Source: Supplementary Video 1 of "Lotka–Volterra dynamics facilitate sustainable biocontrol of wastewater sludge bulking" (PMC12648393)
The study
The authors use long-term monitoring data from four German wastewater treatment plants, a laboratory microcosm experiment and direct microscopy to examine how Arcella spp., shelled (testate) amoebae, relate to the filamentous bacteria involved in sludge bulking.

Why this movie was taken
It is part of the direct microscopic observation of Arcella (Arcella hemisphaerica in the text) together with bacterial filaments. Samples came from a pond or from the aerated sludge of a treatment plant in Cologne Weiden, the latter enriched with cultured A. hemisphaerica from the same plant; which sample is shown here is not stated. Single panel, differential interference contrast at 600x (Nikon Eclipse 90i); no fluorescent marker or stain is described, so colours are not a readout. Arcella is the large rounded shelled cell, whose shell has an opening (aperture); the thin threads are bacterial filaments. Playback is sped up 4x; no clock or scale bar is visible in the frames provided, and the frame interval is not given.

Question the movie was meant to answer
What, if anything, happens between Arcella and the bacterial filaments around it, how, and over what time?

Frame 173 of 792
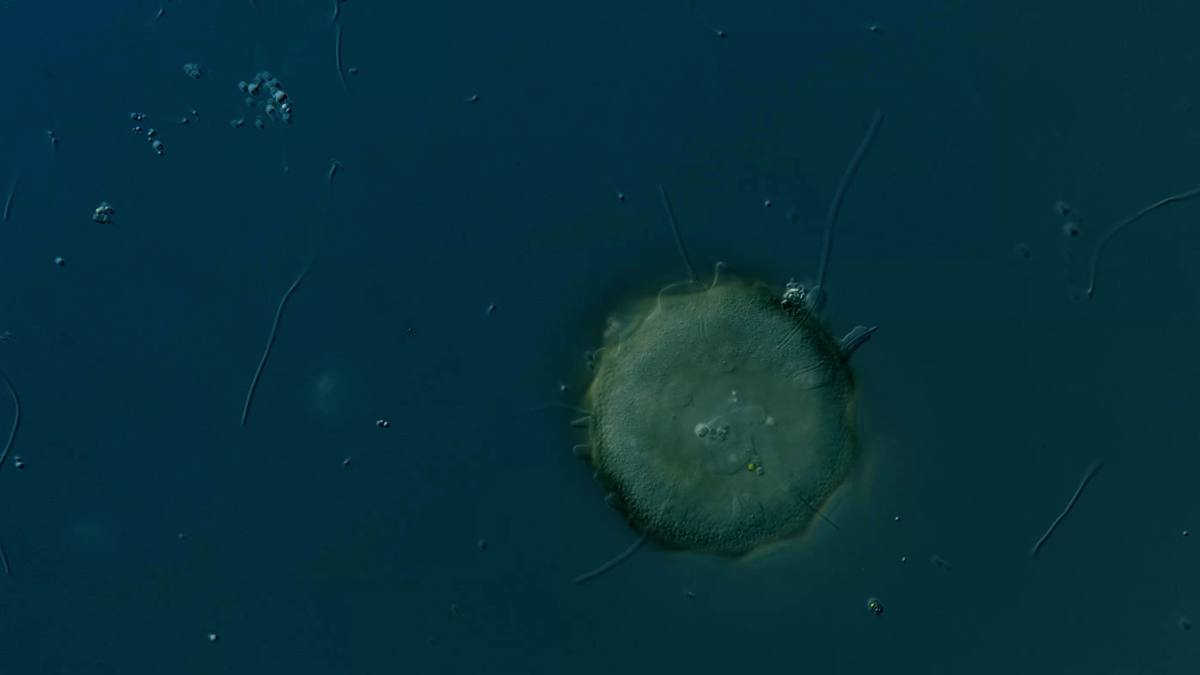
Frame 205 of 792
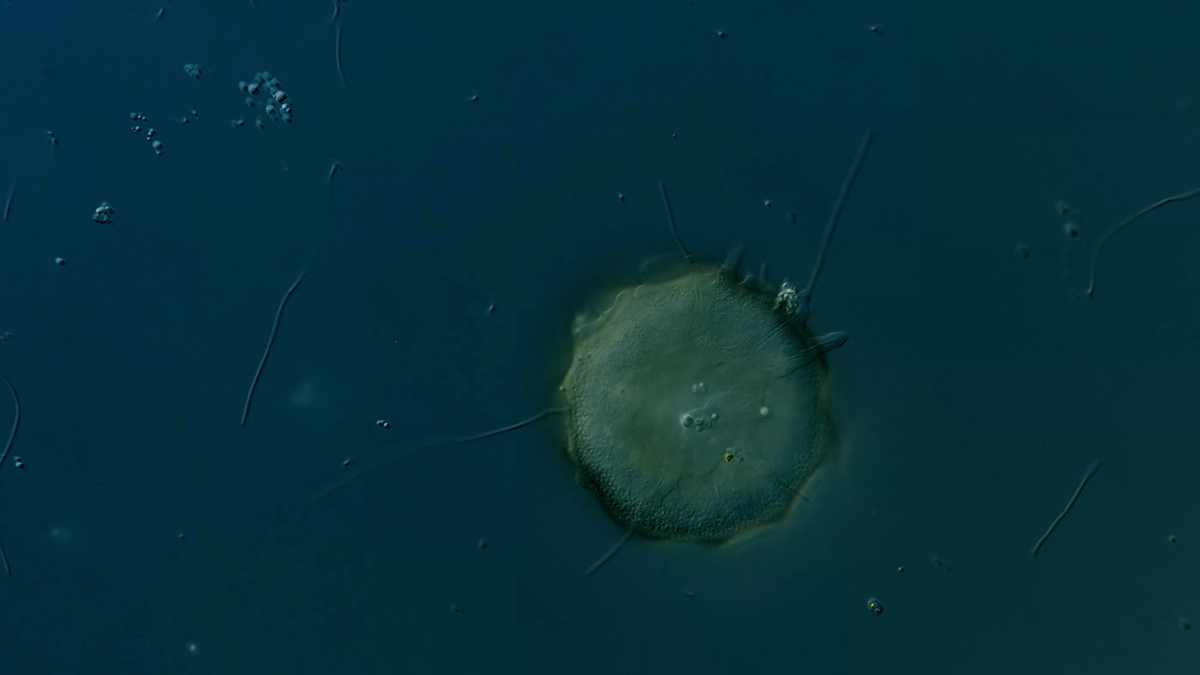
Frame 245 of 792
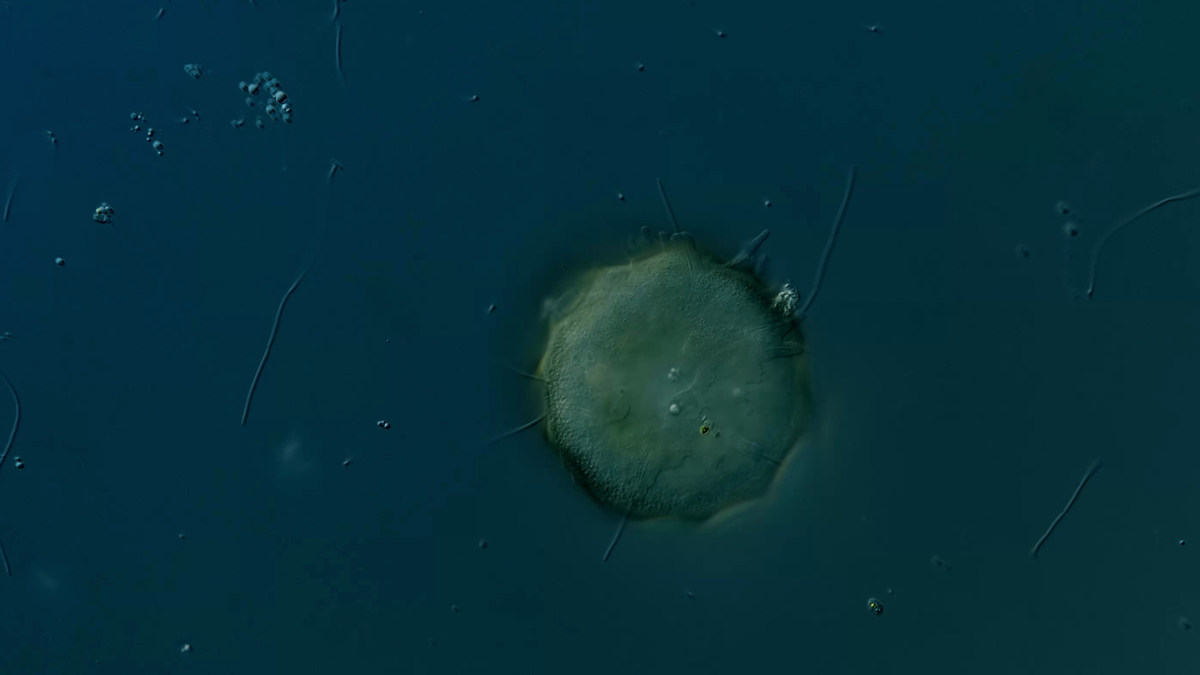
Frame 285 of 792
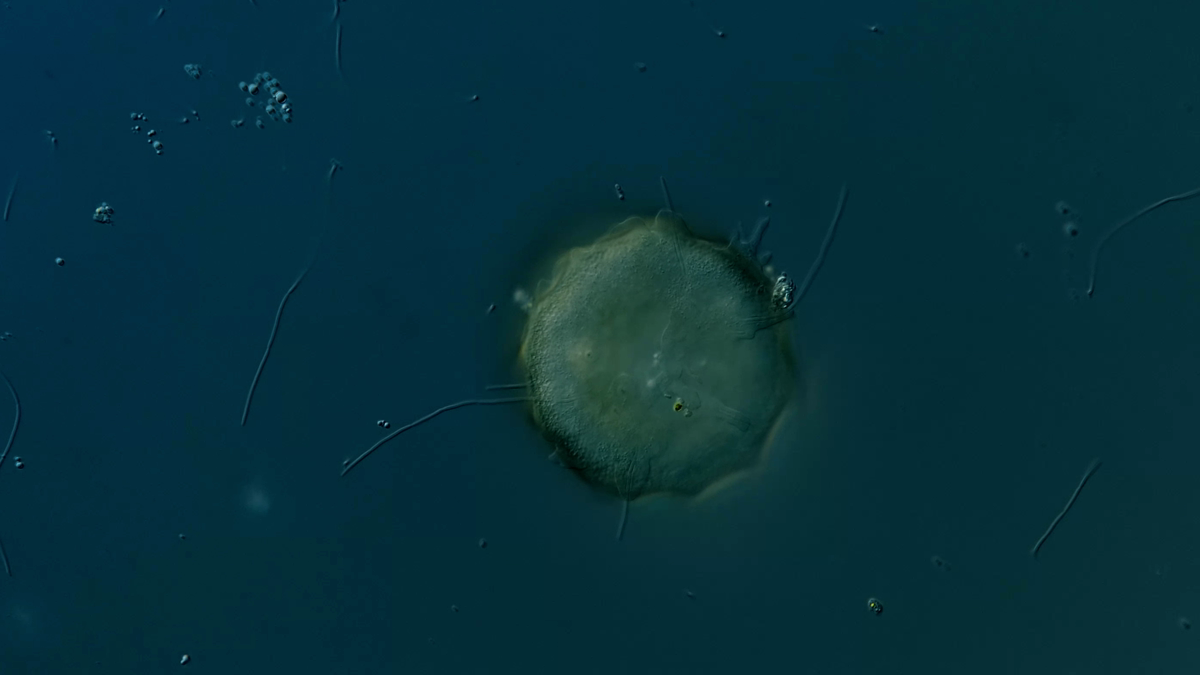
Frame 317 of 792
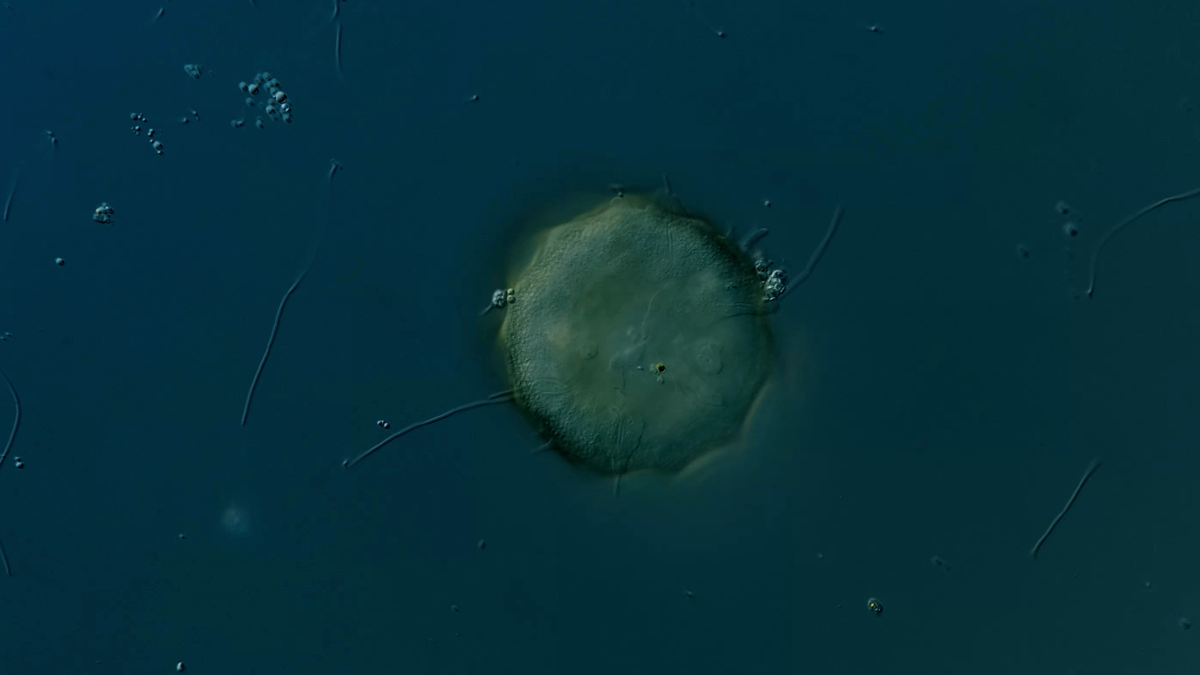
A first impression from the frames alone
Pseudopod slides outward as a tube to the filament's trailing end, closes over it, then withdraws with it. Seen: in three cases (about 173-245, 285-317, 551-610) a process already on a filament advances outward along it until little or nothing protrudes, then shortens inward; twice its tip looks split. Inference: the split tip is an optical section through an open phagocytic tube, so the amoeba covers the last free end while the inner part already lies beneath the shell. Capping the end removes the protruding tail that would stop a vacuole sealing. The order grip, pull, sheath, withdraw recurs, which argues against chance overlap. Tip-to-base engulfment of filamentous bacteria is known from other phagocytes; that it works here beneath a shell as a repeated end-capping step is what merits attention. Sealing and digestion are not seen.

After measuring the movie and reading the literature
Shelled amoeba reels bacterial threads into closing sleeves
In two of the five thread withdrawals followed closely, all in one shelled amoeba, a sleeve of the cell body stayed nearly still while the bacterial thread was reeled in, and its end rounded over once the thread's last free end had passed; whether the sleeve truly seals cannot be seen.

What decides the question, a z-stack with a membrane label or outside-accessible dye, does not exist here. Sealing is therefore untested. The evidence is one cell, with a closed tip in two of five withdrawals followed.

Arcella feeds on threads longer than its pseudopodia. The first reader proposed that a pseudopod slides out to a thread's trailing end, closes over it and withdraws with it, three times. Closure holds in two cases, but the motion was misread.

In the best case, b2, two lobes flank the filament from frame 33 and grow until about frame 147, their lip going from 157 to 180 px from the shell centre. Then the lip stops. In frames 169-193, when the first reader saw an advance, it drifts slightly inward while the filament end moves in more than three times faster, and the exposed end falls from 11.8 to 2.1 px. The amoeba is reeling the thread through a nearly still sleeve. By frame 201 the split lip is one rounded tip. The filament then ends 14-16 px behind that tip in eight of eight frames, and both move under the shell. Inner filament lines are present behind this point and absent ahead of it and in a free pseudopod. Against this, the tip edge blurs steadily through closure, though static debris stays sharp and no focus step occurs.

Filament b3 repeats the order up to a blunt tip at frame 289, but does not clearly withdraw before fading. In the third case the filament lies at one edge of a process and a lamella then hides it. Filament b1 is drawn in with no cap visible. So is b7, and the paper's Fig. 4F labels b7 as protruding again. Capping is thus not shown to be a regular step.

The best account for b2 and b3 is an open sleeve that is held while prey is pulled in and rounds over when the end passes. Two lobes or a groove, with sealing later at the aperture, remain possible. Actin, fusion, digestion and the supposed need to remove a protruding tail are inferred.

The paper reports pulling to the aperture for phagocytosis; Fig. 4C and 4D print b2 before and after closure without comment. The nearest known case opened is the open, actin-cuffed tubular phagosome of macrophages on Candida hyphae, which stays open; Dictyostelium cups close over yeast. What is left as new is the hold, reel and round-over sequence in a shelled amoeba, in one event outside the shell. It is a modest new case of a known kind.

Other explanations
1. Process slides outward over a still filament (first reader). Fits only early b2 growth (f33 to about f99). At the cited frames the lip is flat or falling in b2 and flat in b3. Only case 3 has a late advance. Likelihood for the stated intervals 0.1.
2. Process above or below the filament, no enclosure. For: single plane; b2's edge drifts out of focus. Against: lobes on both sides, rounding as the end passes, fixed core gap in 8 of 8 frames. Likelihood 0.2 for b2, 0.3 for b3, 0.5 for case 3.
3. Gripping lobes or an adhesive groove, with sealing later at the aperture as the paper's wording implies. For: fusion unseen; no cap in b1 or b7. Against: single rounded contour in b2. Likelihood 0.4.
4. Microscope focus change makes the end vanish. Against: static debris sharpness is steady, no step at closure. Likelihood 0.05 for b2, 0.15 for b3 (not tested there); may contribute in case 3.

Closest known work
Nearest: PMC5897098 (opened). Macrophages form open tubular phagosomes with an F-actin cuff around long Candida hyphae; 68.5% only partly internalised. Same: tube around a filament with a free outer part. Different: that cuff is stable for at least 90 min, whereas here the filament is reeled through and the tip rounds over. It cites similar cuffs on other filamentous targets (Prashar et al. 2013, not opened).
PMC12648393 (source, opened): same event, reported as pulling to the aperture; no sleeve described.
PMC3022777 (opened): Dictyostelium cups close on top of particles, or arrest at a neck; no filament reeling.
PMC7416115 (opened): a Dictyostelium regulator needed for elongated bacteria; no end closure in passages read.
Left as new: the timed hold, reel and round-over sequence in a shelled amoeba (2 events). Classic accounts of naked amoebae eating Oscillatoria are from memory and untested; Dumack et al. on the arcellinid shell, cited by the source, was not opened. Ten searches found no such description in Arcella, but older and closed papers are out of reach.

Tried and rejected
Outward sliding at the stated frames: rejected for b2 and b3. Three cases of capping: reduced to two. Repeated or spliced frames: none. A growing gap between filament end and closed tip: measured as constant. My own earlier statement that b2's tip edge stays sharp: wrong, it declines steadily; only a focus step at closure is excluded. Space-time plot of case 3: uninformative. b7 and b1 as further cases: no cap seen.

